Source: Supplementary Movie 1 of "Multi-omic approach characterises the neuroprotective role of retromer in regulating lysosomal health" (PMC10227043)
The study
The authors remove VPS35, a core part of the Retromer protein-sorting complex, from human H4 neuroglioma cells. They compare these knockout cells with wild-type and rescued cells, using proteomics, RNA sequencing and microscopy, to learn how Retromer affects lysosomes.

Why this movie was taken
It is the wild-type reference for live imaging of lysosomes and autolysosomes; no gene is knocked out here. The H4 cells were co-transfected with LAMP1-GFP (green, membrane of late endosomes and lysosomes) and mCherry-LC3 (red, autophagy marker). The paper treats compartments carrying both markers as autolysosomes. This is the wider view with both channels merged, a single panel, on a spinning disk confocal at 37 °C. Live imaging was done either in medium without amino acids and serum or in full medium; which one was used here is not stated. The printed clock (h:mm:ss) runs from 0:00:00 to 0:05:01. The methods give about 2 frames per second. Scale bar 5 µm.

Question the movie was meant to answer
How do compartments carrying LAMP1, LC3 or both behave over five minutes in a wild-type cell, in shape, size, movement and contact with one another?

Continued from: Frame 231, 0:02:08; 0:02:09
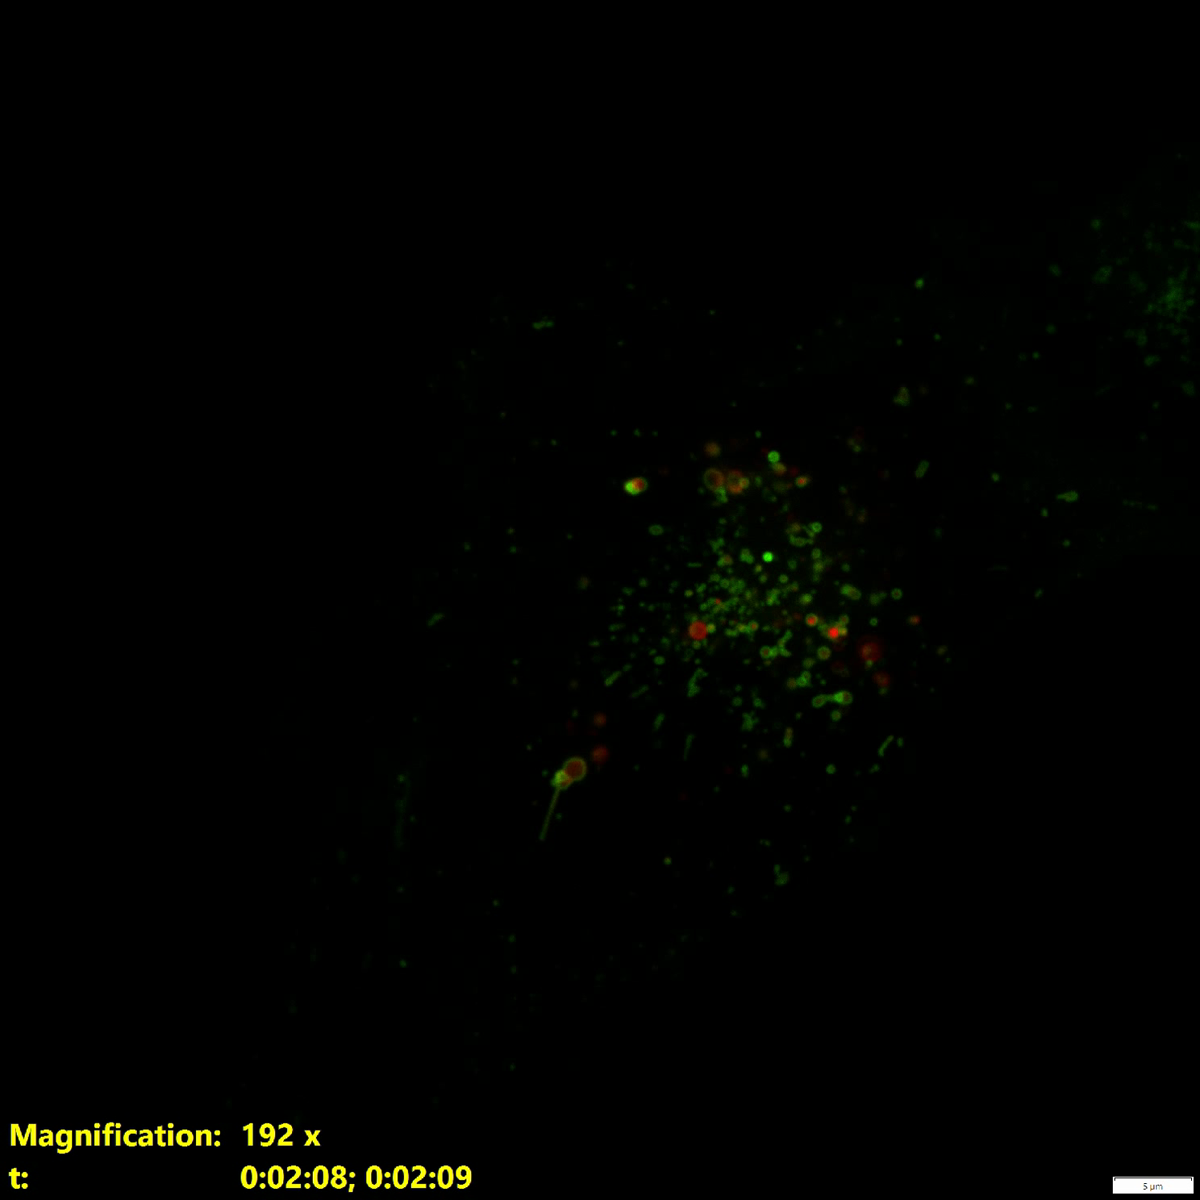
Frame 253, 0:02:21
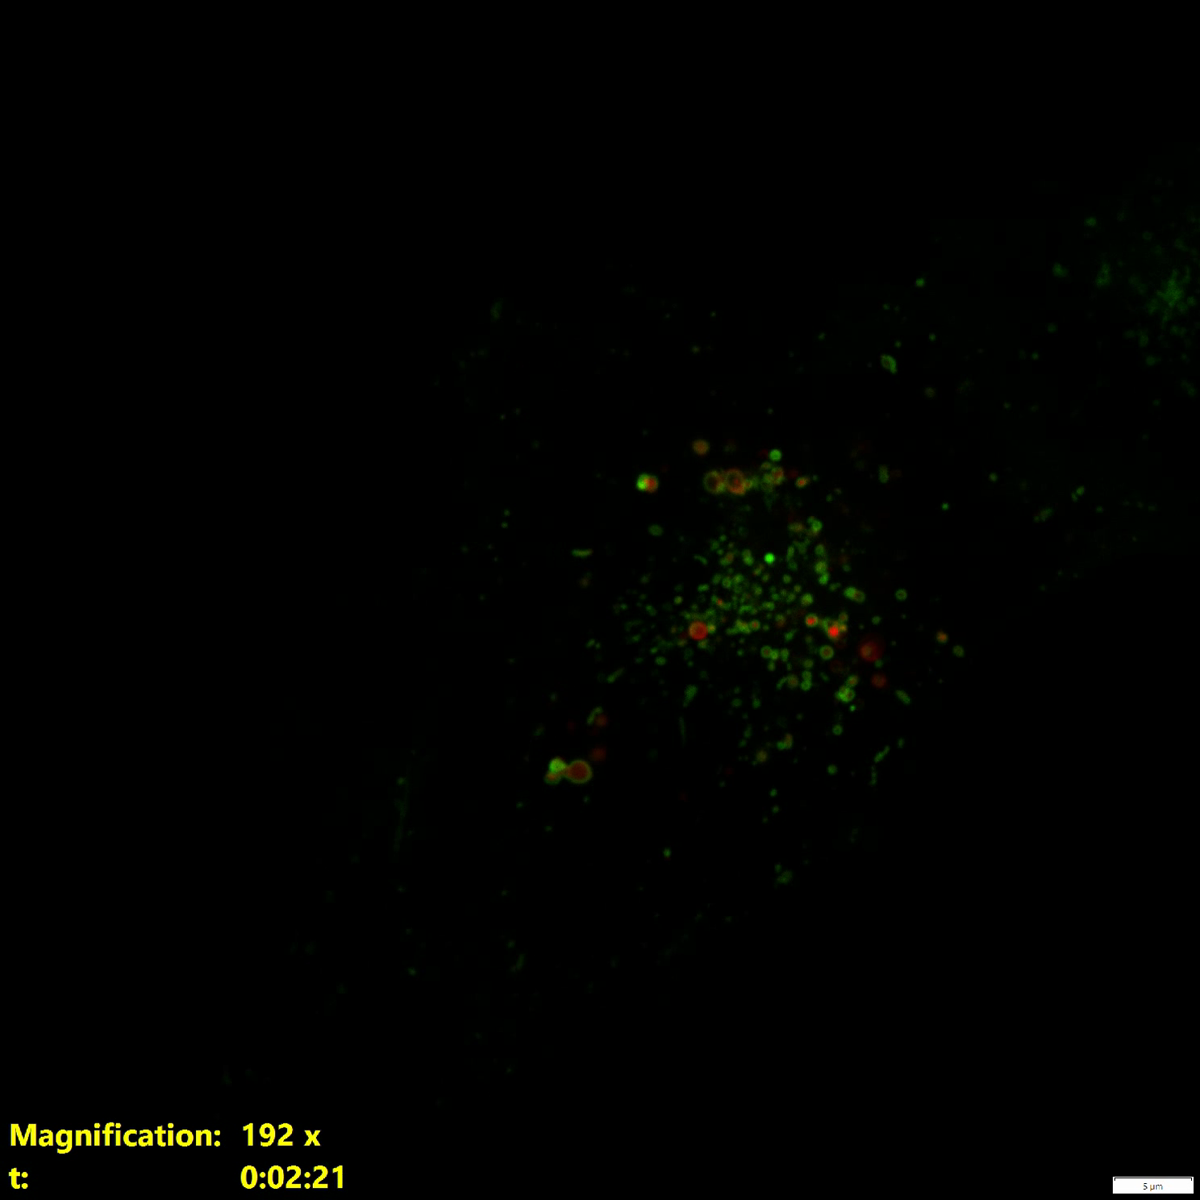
The autolysosome has now reabsorbed, or otherwise lost, the rest of its visible tubule. The stub stays about 3 µm long, slightly curved and still LC3-positive, until roughly 2:12, drops to no more than about 1 µm by 2:15, and is gone by 2:21. In its place the organelle keeps a lobed bulge, rich in LAMP1 and also holding LC3, which swings to one side of the rounded body. Withdrawal in steps fits successive loss of holding points, with membrane tension pulling the rest home. A LAMP1 dot below the bulge was already beside the tubule before it shortened, and a rod that passes there at 2:13–2:15 comes in from the side and moves on. Neither is a pinched-off tip, so this interval gives no evidence of scission or reformation.

The shuttling autolysosome moves about 0.8 µm inward by 2:13 and then almost stops, cap outward. The LAMP1 dumbbell draws together into adjoining lobes by 2:14. The oval lobe then rolls around its partner, and a ring, probably the same one, is parting from it by 2:20. This favours transient docking over complete fusion. From about 2:15, a LAMP1 rod lies beside an LC3 body next to the formerly tubulated autolysosome, without visible merging.

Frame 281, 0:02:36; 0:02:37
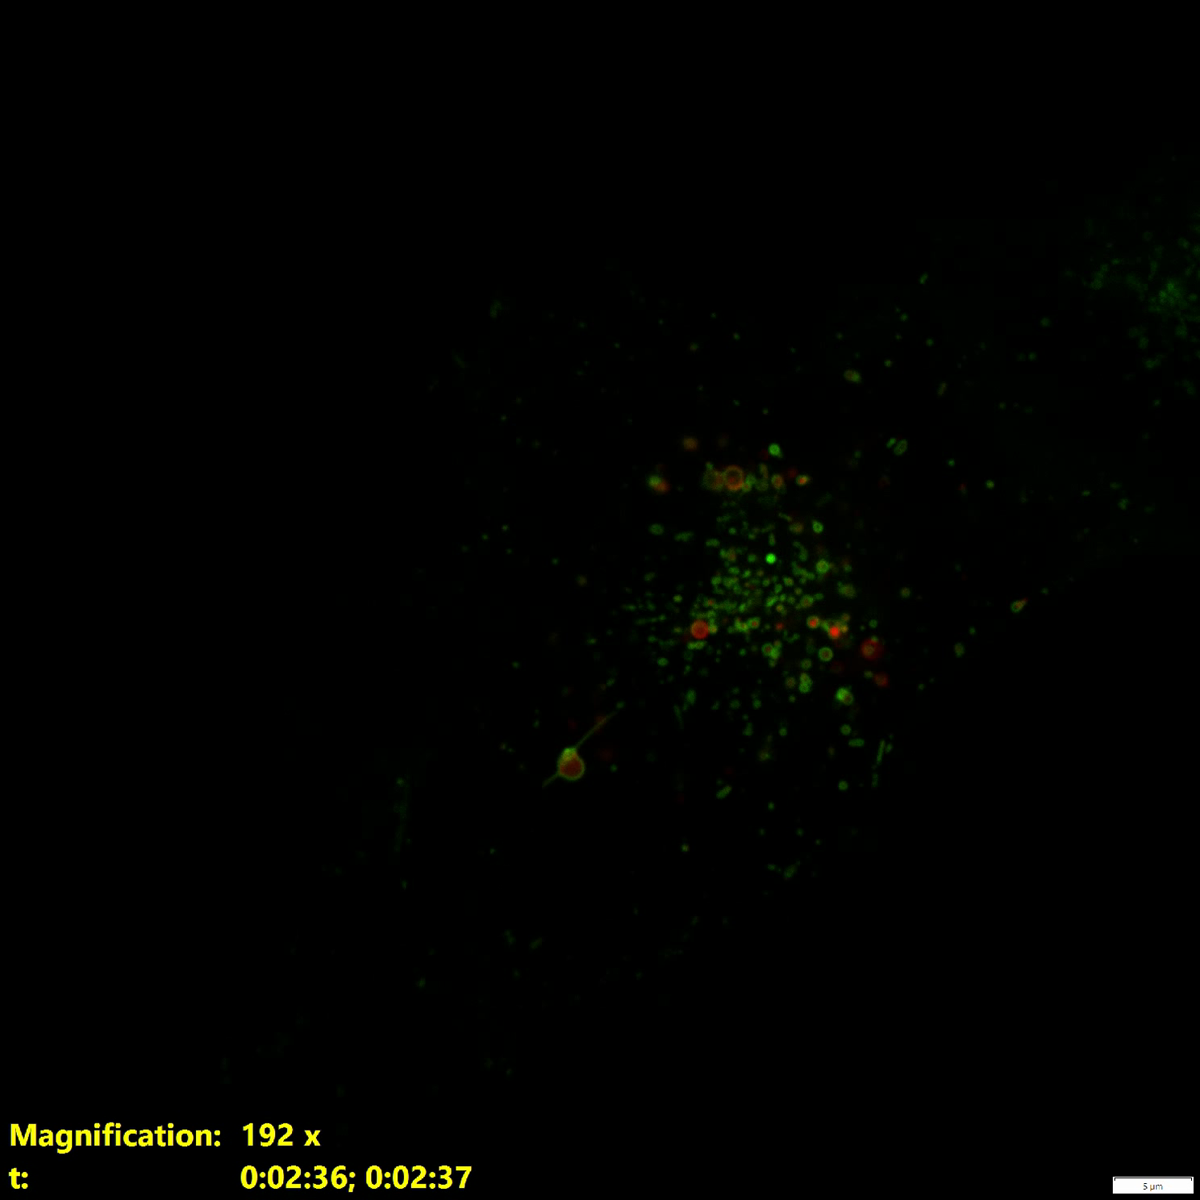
The autolysosome has begun tubulating in a new direction, so its earlier retraction had not ended its capacity to deform membrane. A short outward stub returns by 2:24, and it carries strong LC3 until about 2:32, then thins and loses most of that signal. Lumenal content thus seems to enter wide protrusions more readily than narrow ones. On the cluster-facing side, a bud rises from the LAMP1-rich bulge as a LAMP1 rod draws near it at 2:24–2:25. By 2:26 a second tubule, poor in LC3, links the bulge to a LAMP1 bead that moves away. Either a motor draws out the bud with the bead at its tip, or the rod touched the bud and pulled a tether as it left; no fusion is resolved. The tubule reaches roughly 3 µm by 2:35, while the outward stub remains about 1–1.5 µm. Opposing motors could be pulling both sides. The bulge compacts against the LC3-filled body, consistent with its membrane supplying the tubules.

The shuttling autolysosome pivots and shifts inward by about 0.7 µm; both markers dim, probably through focus loss. At the cluster's opposite edge, what is probably the same small LC3–LAMP1 compartment moves outward in bursts, covering nearly 3 µm after 2:34, near 1 µm/s, as expected of kinesin transport, leaving its LAMP1 neighbour behind.

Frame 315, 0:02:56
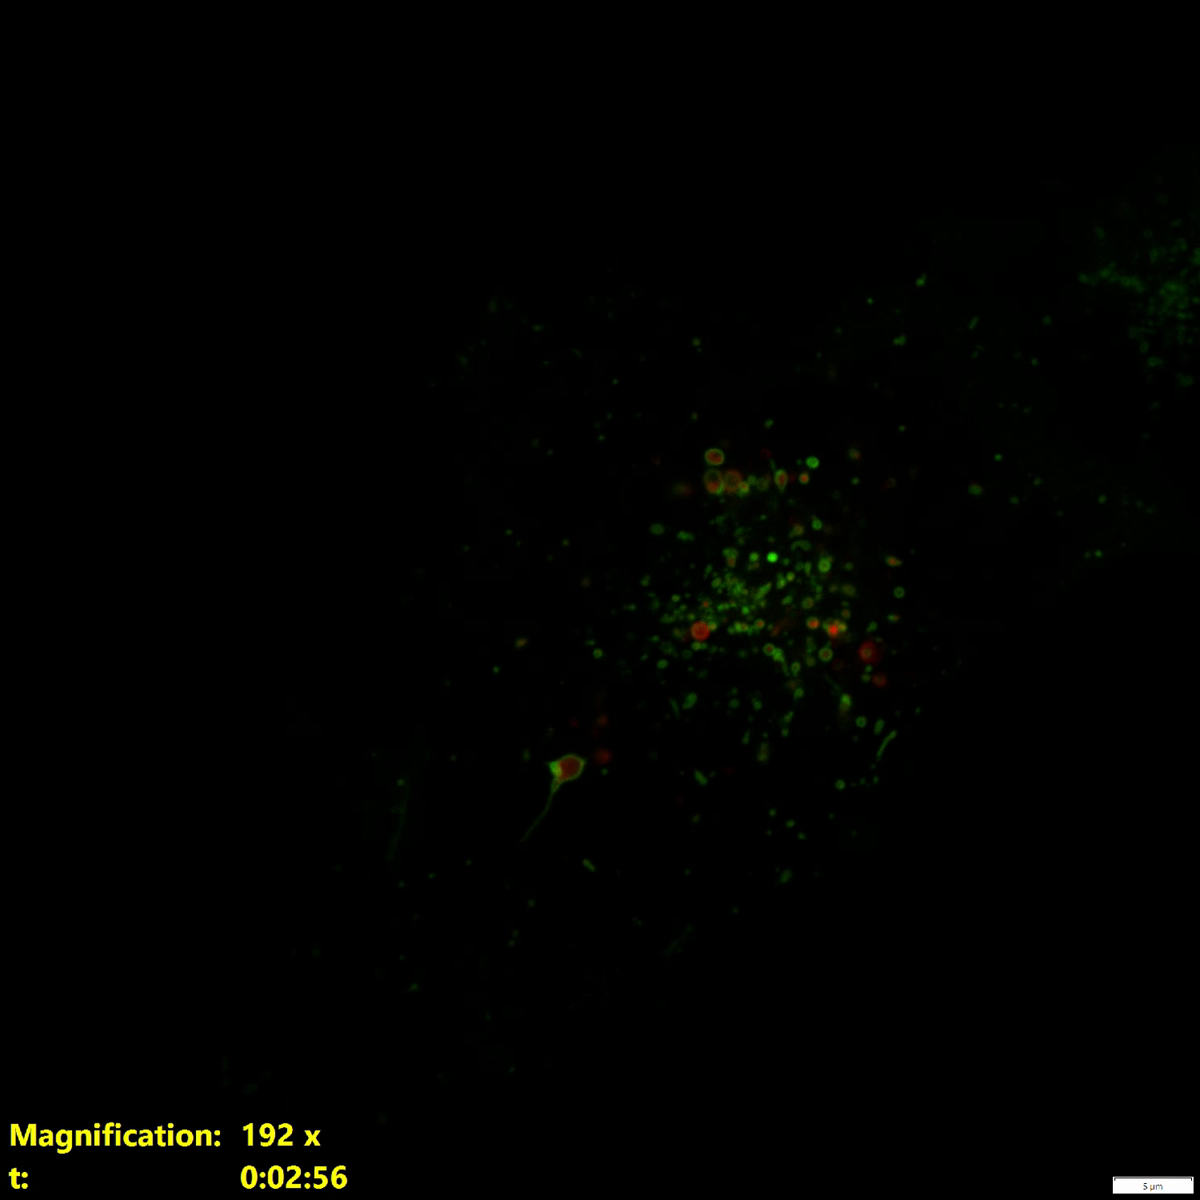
The autolysosome has switched the side from which it draws membrane. Its LAMP1 tubule toward the cluster lengthens to near 4 µm and holds until 2:46, then recoils completely within about two seconds, a LAMP1 spot that lay against it staying behind. The outward tubule is already lengthening before that loss, from about 1.5 to 2.5 µm, and reaches roughly 4.5 µm by 2:52. The LAMP1-rich bulge then sits at the outward base, so membrane has probably been redistributed around the limiting membrane under opposing pulls. LC3 stays mainly in the body but shows briefly in the inner part of the recoiling tubule. LC3 spots beside the lost tubule remain, so they were probably separate bodies, not exported lumen. I see no clear severed length.

What is probably the same small LC3–LAMP1 compartment pauses until 2:43, then reverses and travels about 8 µm to the cluster, peaking near 1 µm/s and slowing on arrival, as expected of dynein.

The shuttling autolysosome, still dim, creeps inward by over 1 µm. Another LC3 body moves beside the two adjoining autolysosomes and shows a clear LAMP1 rim; all three stay distinct.

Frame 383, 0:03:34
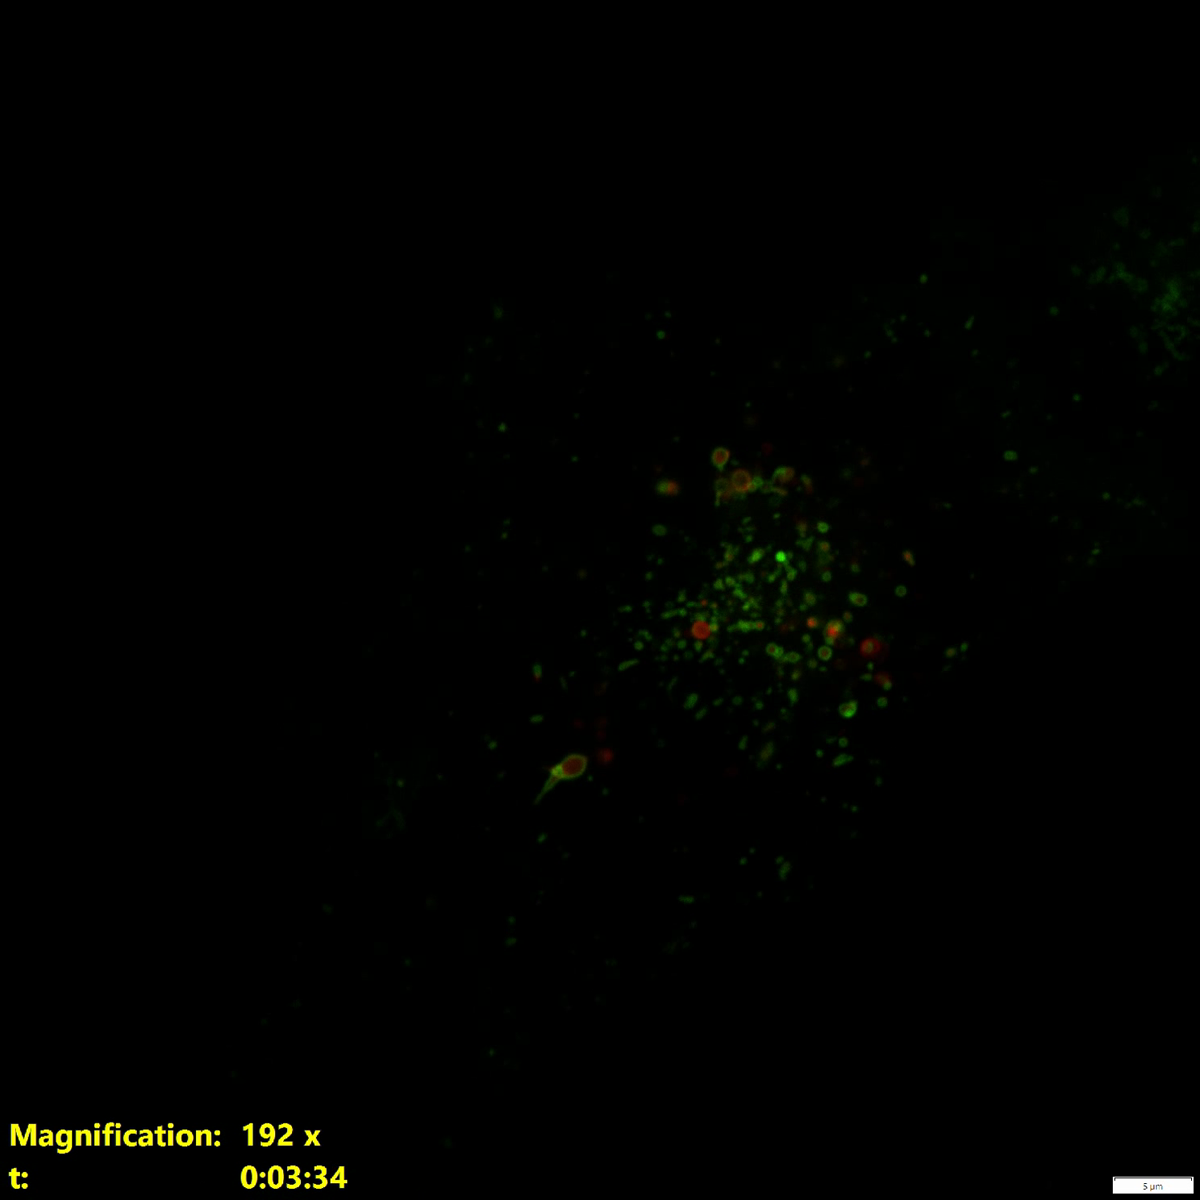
The autolysosome is giving up part of its LAMP1 tubule again while shifting the direction of pull. The tubule swings but stays near 4–4.5 µm until about 3:08, then straightens outward. It holds between 3 and 4 µm until 3:18, then loses about 2 µm in roughly a second. This abrupt snap, like the earlier ones, fits release of a motor or anchor against membrane tension, and I see no severed length. A side tubule of about 1.5 µm shows from 3:02 to 3:08 and is gone by 3:15, so more than one site can probably be pulled at once. Meanwhile the LC3-filled body draws out toward the remaining tubule, whose base becomes a broad LAMP1-rich taper. LC3 extends into this taper and its stub, and by 3:33 a small LC3-positive prong with little LAMP1 juts from the side of the base.

The shuttling autolysosome creeps about 1 µm outward, cap leading. Both markers recover from about 3:15, supporting focus loss rather than cargo loss.

Of the two adjoining autolysosomes, one stays distinct while its partner fades from about 3:15 but leaves a faint outline, more consistent with overlap or focus loss than with fusion. The third autolysosome becomes teardrop-shaped, perhaps under pull.

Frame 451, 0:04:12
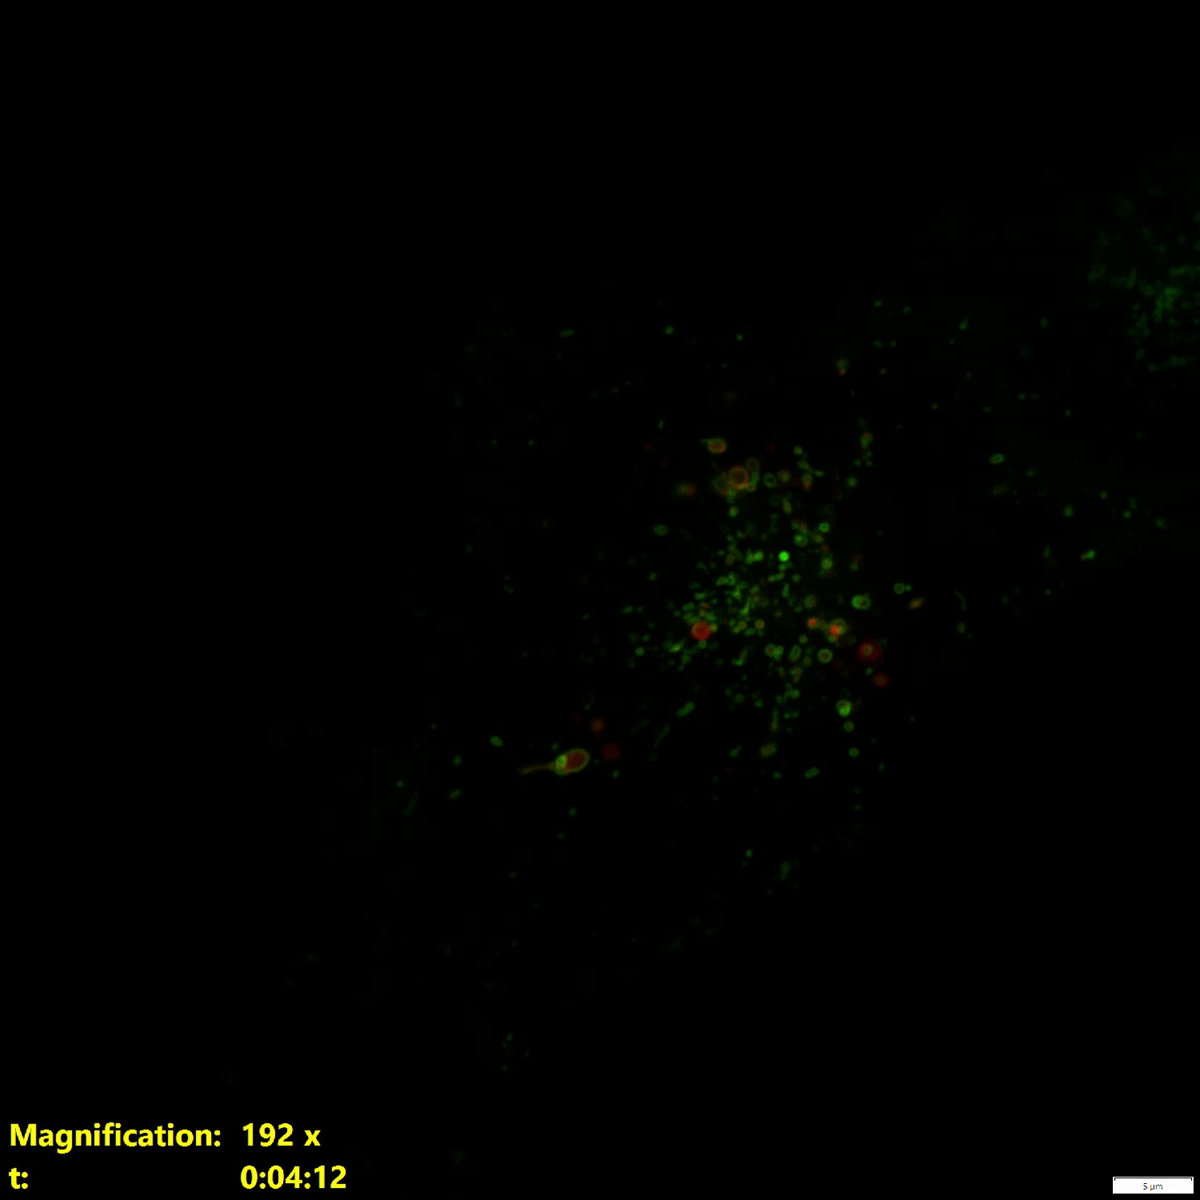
The autolysosome now extends a protrusion rich in LC3, not just LAMP1 membrane. Its old tubule collapses between about 3:36 and 3:44 into a rounded bulb with an LC3-positive lumen, so the small ring at the base is probably swollen tubule rather than a docked lysosome. Meanwhile the LC3 prong beside it lengthens in a direction rotated toward the side, and by 3:46 it is the main tubule. LC3 there is at least as strong as LAMP1, some twenty times its share in the early long tubule. A thin strand with LAMP1 but little LC3 continues past its end, giving roughly 2.5–3 µm in all. Lumenal content has probably been drawn into a wide tubule; an attached LC3-positive tubular compartment is possible. In U2OS cells treated to prolong tubulation, most LAMP1 tubules also carry mCherry from mCherry-LC3 [PMC4585463].

The two adjoining autolysosomes again show separate LAMP1 rims by 3:46, so the earlier fading was not fusion. The teardrop-shaped third one rounds up early, as if released from pull.

The shuttling autolysosome moves about 1.3 µm outward by 3:46, then 2.5 µm inward. At the opposite edge, a small LC3–LAMP1 compartment travels about 2.5 µm inward after 4:00. A LAMP1 strand, already separate at about 3:55, touches its rear end and parts again by 4:05, so it is probably a tubular lysosome making brief contact, not a product of scission.

